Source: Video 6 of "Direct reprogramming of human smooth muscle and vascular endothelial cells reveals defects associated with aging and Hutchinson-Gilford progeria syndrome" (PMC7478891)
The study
The authors convert human skin fibroblasts from healthy donors and from patients with Hutchinson-Gilford progeria syndrome (HGPS) into induced smooth muscle cells (iSMCs, by expressing MYOCD) or induced endothelial cells, and use them in microfluidic models of the vessel wall.

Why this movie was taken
It is the untreated HGPS condition of a permeability assay; companion movies use the same cells with blocking antibodies. A central channel holds a 3D fibrin matrix with embedded HGPS iSMCs. Endothelial cells line the interface between it and a lateral channel. Fluorescent 70 kDa dextran (red) is injected into the lateral channel and imaged live on a confocal microscope. Red reports dextran only; cells are not labelled in this view. Single panel. The methods give one stack every 3 min; the file has about 5 distinct images. No clock or scale bar is printed; each channel is 200 µm thick. The frames carry no labels.

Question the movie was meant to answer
How does the dextran signal on either side of the endothelial interface behave over time when HGPS iSMCs are in the matrix?

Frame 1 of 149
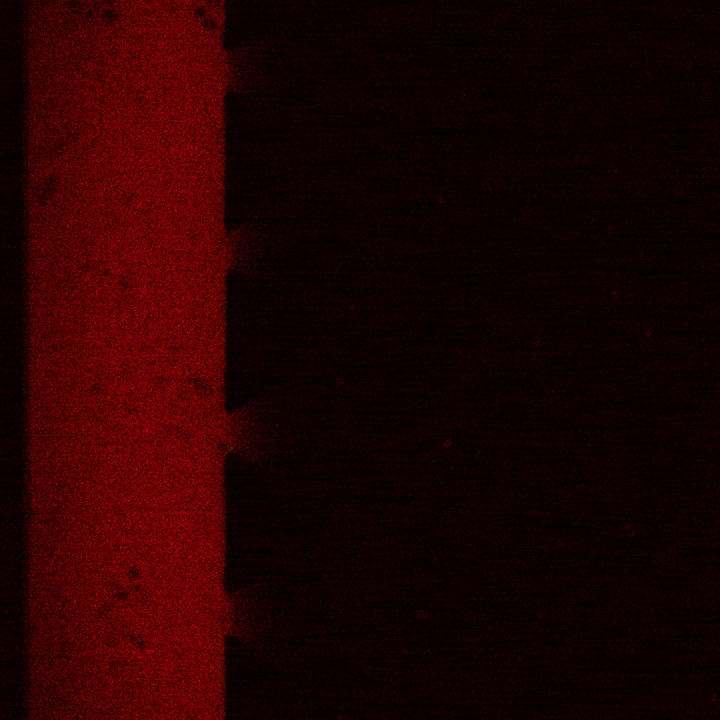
This microfluidic vessel wall has a lateral channel standing in for the lumen, an endothelial layer as the barrier, and a fibrin matrix holding HGPS iSMCs as the muscular layer beneath. A healthy endothelium seals its cell-cell junctions and slows the escape of macromolecules. Dextran of 70 kDa, similar in size to albumin, should cross mostly between cells, through junctions or gaps, with a slower contribution from vesicles. Once across, it diffuses easily through fibrin, whose pores are far larger (about 1.7 µm in one preparation, PMC4538789). The test is therefore how well endothelium next to HGPS iSMCs holds back the tracer; smooth muscle cells can loosen or tighten junctions through secreted signals.

At this first time point the matrix is nearly empty, so the driving gradient is close to maximal. The lumen is brightest beside the endothelium and about a third dimmer along its far wall, probably because the injected dextran is still mixing. Dextran has already begun to enter at four regularly spaced openings, most strongly at the third, where faint plumes fade within about a quarter of the channel width. Just inside the openings it stands at only about 20 to 40% of the lumen level. The solid stretches between them are probably device posts, so only the openings test the endothelium. Small dextran-excluding patches in the lumen are probably cells. These early plumes show some passage, but one time point cannot distinguish slow leakage through an intact layer from local gaps.

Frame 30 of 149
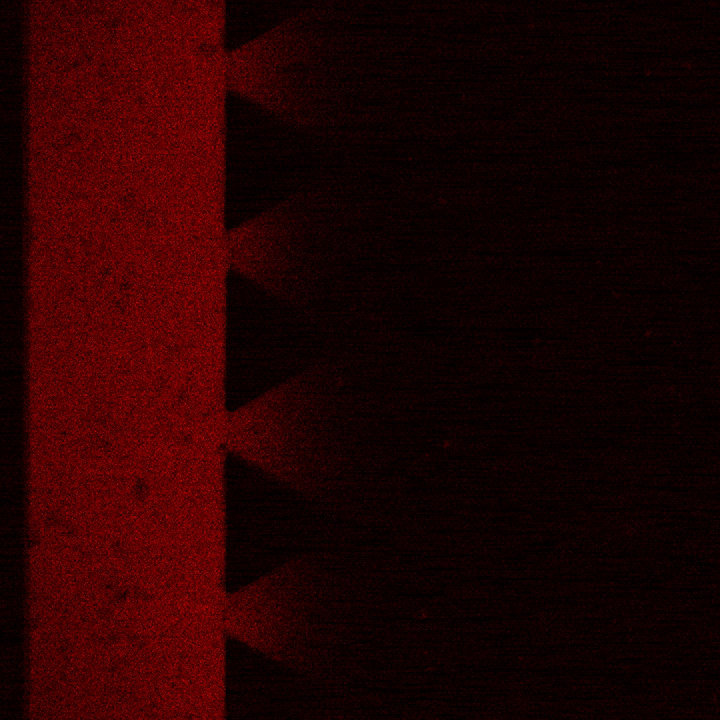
Dextran pours through the endothelial interface and spreads into the fibrin. All four plumes are brighter and reach two to three times as far as before, about half a lumen width. Just inside the openings, dextran has jumped to roughly 60 to 80% of the adjacent lumen level, so much of the concentration step across the cell layer has already gone even though the lumen beside it is as bright as before. If this is the next stack, that took about 3 min, a poor performance for a barrier to a 70 kDa tracer. The lumen's far side has brightened while its centre has dimmed a little, as expected if the injected dextran is still evening out.

Leakage at every opening argues against a single tear, but it is not equal: the second opening has let through roughly 40% less than the other three, so its endothelium is probably the tightest, while the third plume is slightly the strongest. The plumes' straight, sharp sides show that tapering posts shape the fans. A faint dark patch in the first fan may be an embedded cell, newly outlined by tracer. Many dextran-excluding patches in the lumen have changed position, so they were probably loose cells or clumps rather than the endothelial lining. Without an iSMC-free or healthy-cell comparison, this leak cannot be assigned to the HGPS iSMCs.

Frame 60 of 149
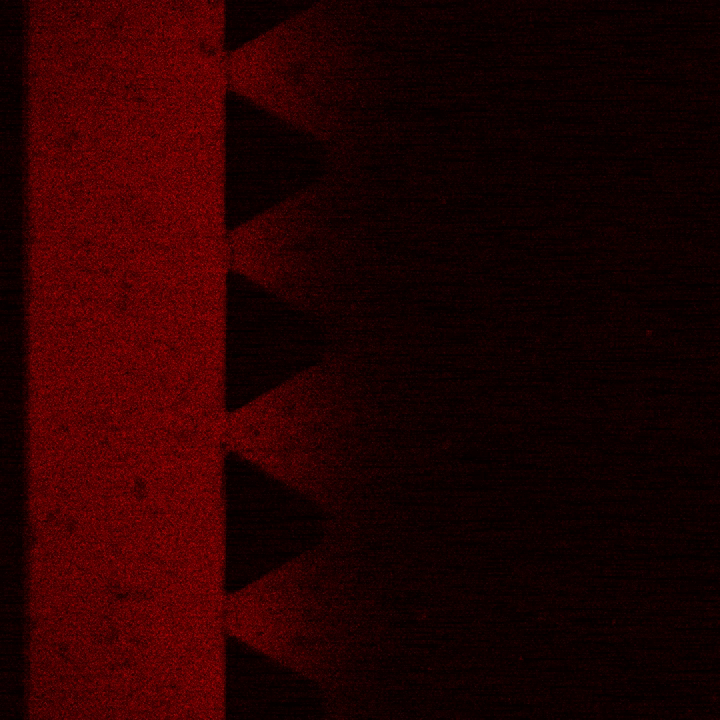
Dextran keeps entering the fibrin at about the same rate as before, so the endothelium is still leaking at every opening. The fans have brightened along their length, and their fronts have passed the post tips and begun to merge into one faint, shared band, roughly three quarters of a lumen width from the interface. The dark wedges between them now show their blunt tips, confirming that they are solid posts. The lumen has dimmed by only about 2%, so the source remains effectively constant.

Gel just inside the first, third and fourth openings now stands near 90% of the adjacent lumen level, but only about 75% at the second, which still lags in total dextran. A thin, darker line spans the first and second throats, and more faintly the fourth; it is probably the endothelial layer excluding dextran. The first opening has this line yet has filled almost as much as the third, so a cell layer can be present and still leak freely. Steady leakage could explain the filling without any further junction opening. Dark patches in the first, second and third fans are probably embedded iSMCs outlined by the surrounding tracer, though displaced endothelial cells are possible. Most lumen patches have stayed where they were about 3 min earlier, so those cells have settled or attached.

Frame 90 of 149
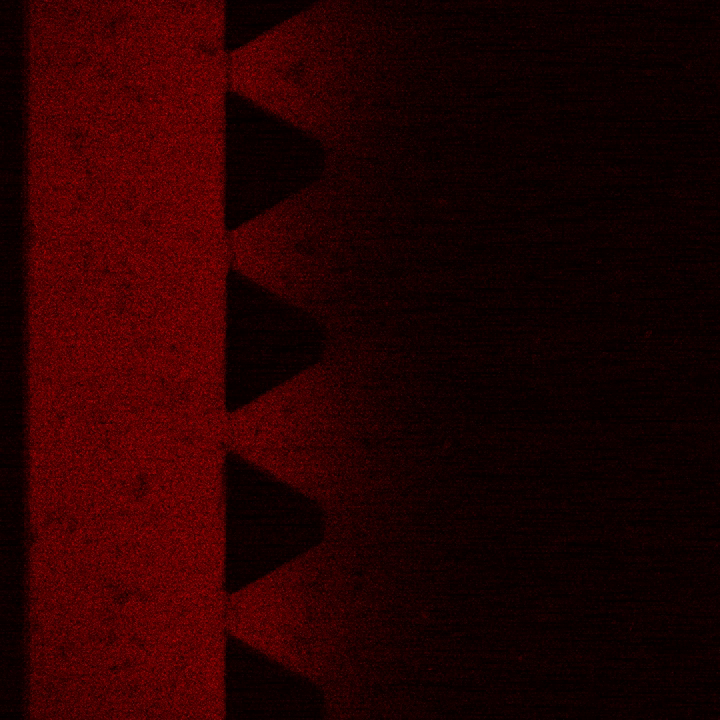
Dextran continues to cross the leaky endothelium and is now spreading through the fibrin as a joined front. Signal from neighbouring openings has merged beyond the posts, outlining their blunt tips, and fades out roughly one lumen width from the interface. The front keeps advancing at every opening without any sudden failure, but not evenly: gel served by the second opening holds about a third less dextran than the rest. Gel inside the first and third throats has almost reached the adjacent lumen level, leaving little concentration step across the cells there, against about 17% at the second. Even so, dextran enters the matrix about as fast as in the earlier intervals. Diffusion across a shrinking step should slow, so fluid moving from lumen to gel, or junctions that are still loosening, may be helping; neither is reported directly.

The thin dark line still spans the first and second throats, and more weakly the fourth, supporting a retained but permeable layer. It is hardest to see at the third. Dark patches within the first and second fans have held their positions, as expected for gel-embedded iSMCs. Lumen patches also stayed put, so those cells are not drifting freely.

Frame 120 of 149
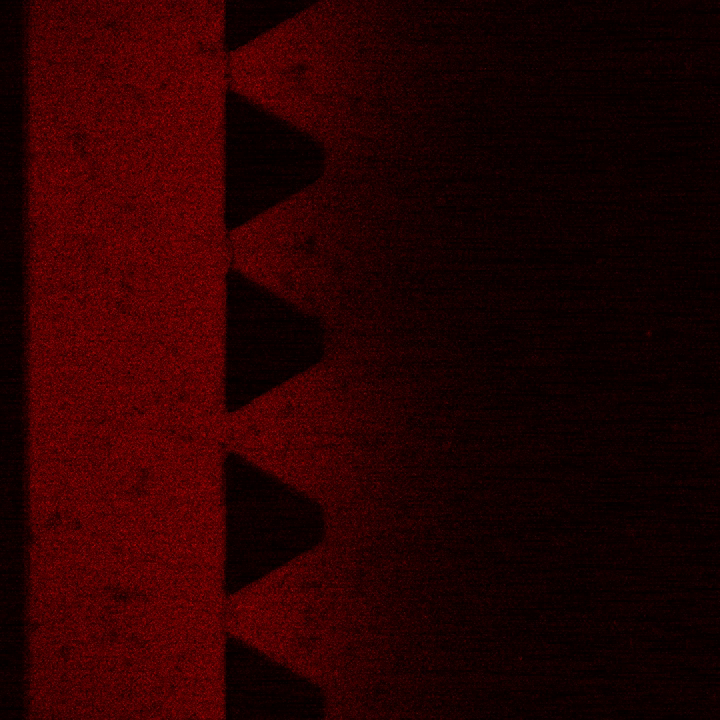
Dextran keeps crossing the leaky endothelium and filling the fibrin, and this interval adds at least as much as any before it. Signal just inside the first, third and fourth throats matches the adjacent lumen, and about 85% of it at the second; the joined front fades out slightly more than one lumen width from the interface. The endothelium therefore adds only modest resistance at most openings. Fibrin within the fans is filled to a near-plateau, and the steepest fall now lies around and beyond the post tips. Simple diffusion from a narrow throat into a widening fan would fall most steeply at the throat, so fluid pushed through the leaky layer probably carries some of the dextran. The lumen is about 5% dimmer than at the previous stack, which fits loss into the gel but could also be bleaching or detector variation.

The endothelium still does not look equal everywhere. The second opening has passed roughly a third less dextran than the others. The dark line persists at the first and second throats, weakly at the fourth, and is weakest at the third, but the first has leaked almost as much as the third, so a missing line alone does not prove a local gap. Dark patches in the first and second fans stay put, supporting embedded cells, probably iSMCs. Several larger lumen patches also hold position, as settled or attached cells would.

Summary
This microfluidic vessel wall tests how well endothelial cells keep 70 kDa dextran in the lumen when HGPS iSMCs occupy the fibrin behind them. Tracer leaks across the endothelium, probably between cells, then spreads through the gel. The file holds five distinct images; times are inferred from one stack every 3 min.

At the first stack (0 min, frame 1), dextran was still evening out across the lumen and faint plumes had already entered at all four openings between the posts. By about 3 min (frame 30), the plumes reached roughly half a lumen width and gel just inside the openings stood at 60 to 80% of the adjacent lumen. By about 6 min (frame 60), they passed the post tips and began to merge. At about 9 and 12 min (frames 90 and 120), a joined front faded out about one lumen width, then slightly more, from the interface, while gel inside three throats came to about match the lumen and the second reached about 85%. The lumen lost about 14% of its mean signal over the movie. No opening failed suddenly. Entry did not slow as the step across the cells shrank, so steady diffusive leakage alone does not explain the filling; fluid flow or further junction loosening could add to it.

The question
On the lumen side, dextran stays high and falls only slightly. On the matrix side, it rises continuously and spreads inward from every opening, so the step across the endothelium nearly disappears except at the second. Frame 1 against frame 120 shows this best; frames 30, 60 and 90 show the gradual course. The movie clearly answers how the signal behaves in this condition: the endothelium is very leaky to 70 kDa dextran. In the companion movies with BMP4- or Jagged 1-blocking antibody, gel just inside the openings reaches only about 40 to 50% and 50 to 70% of the lumen by the last stack, and the gel takes up roughly a quarter and a third as much dextran. That fits a signal from the iSMCs loosening the barrier, but it is one device per condition. Neither a healthy-iSMC nor a cell-free device is shown, so the role of HGPS iSMCs is only partly addressed. A permeability value would also need the scale and calibrated intensity.

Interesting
1. The openings are not equal. The second passed roughly a third less dextran than the other three throughout, and the third led slightly at the start. A dark line, probably the cell layer, is clearest at the first and second throats and weakest at the third, yet the first leaked almost as much as the third. Presence of a layer therefore does not predict its tightness. Confidence is moderate for the second opening's lag and low for a gap at the third. VE-cadherin and nuclear staining of the same device, matched to flux per opening, would test it.

2. Dark patches inside the first and second fans held position and still excluded dextran at about 12 min. They are probably embedded iSMCs with intact membranes and little uptake. Confidence is moderate; bubbles or dense fibrin are alternatives. An SMC marker plus a viability dye would tell.

3. The front advanced by similar steps to the end, net entry did not slow, and the fans filled to a plateau with the steepest fall near the post tips. A simple two-dimensional model of diffusion from a constant source predicts slowing entry and the steepest fall at the throat; adding flow from lumen to gel fits about twice as well. Pressure-driven flow through the leaky layer is therefore a serious possibility, and other groups equalise channel volumes to avoid it (PMC3577697). Confidence is moderate, because stack intervals are inferred and one focal plane is seen; increasing permeability is the main alternative. Equalising channel pressures, or comparing dextrans of different sizes, would separate flow from diffusion.

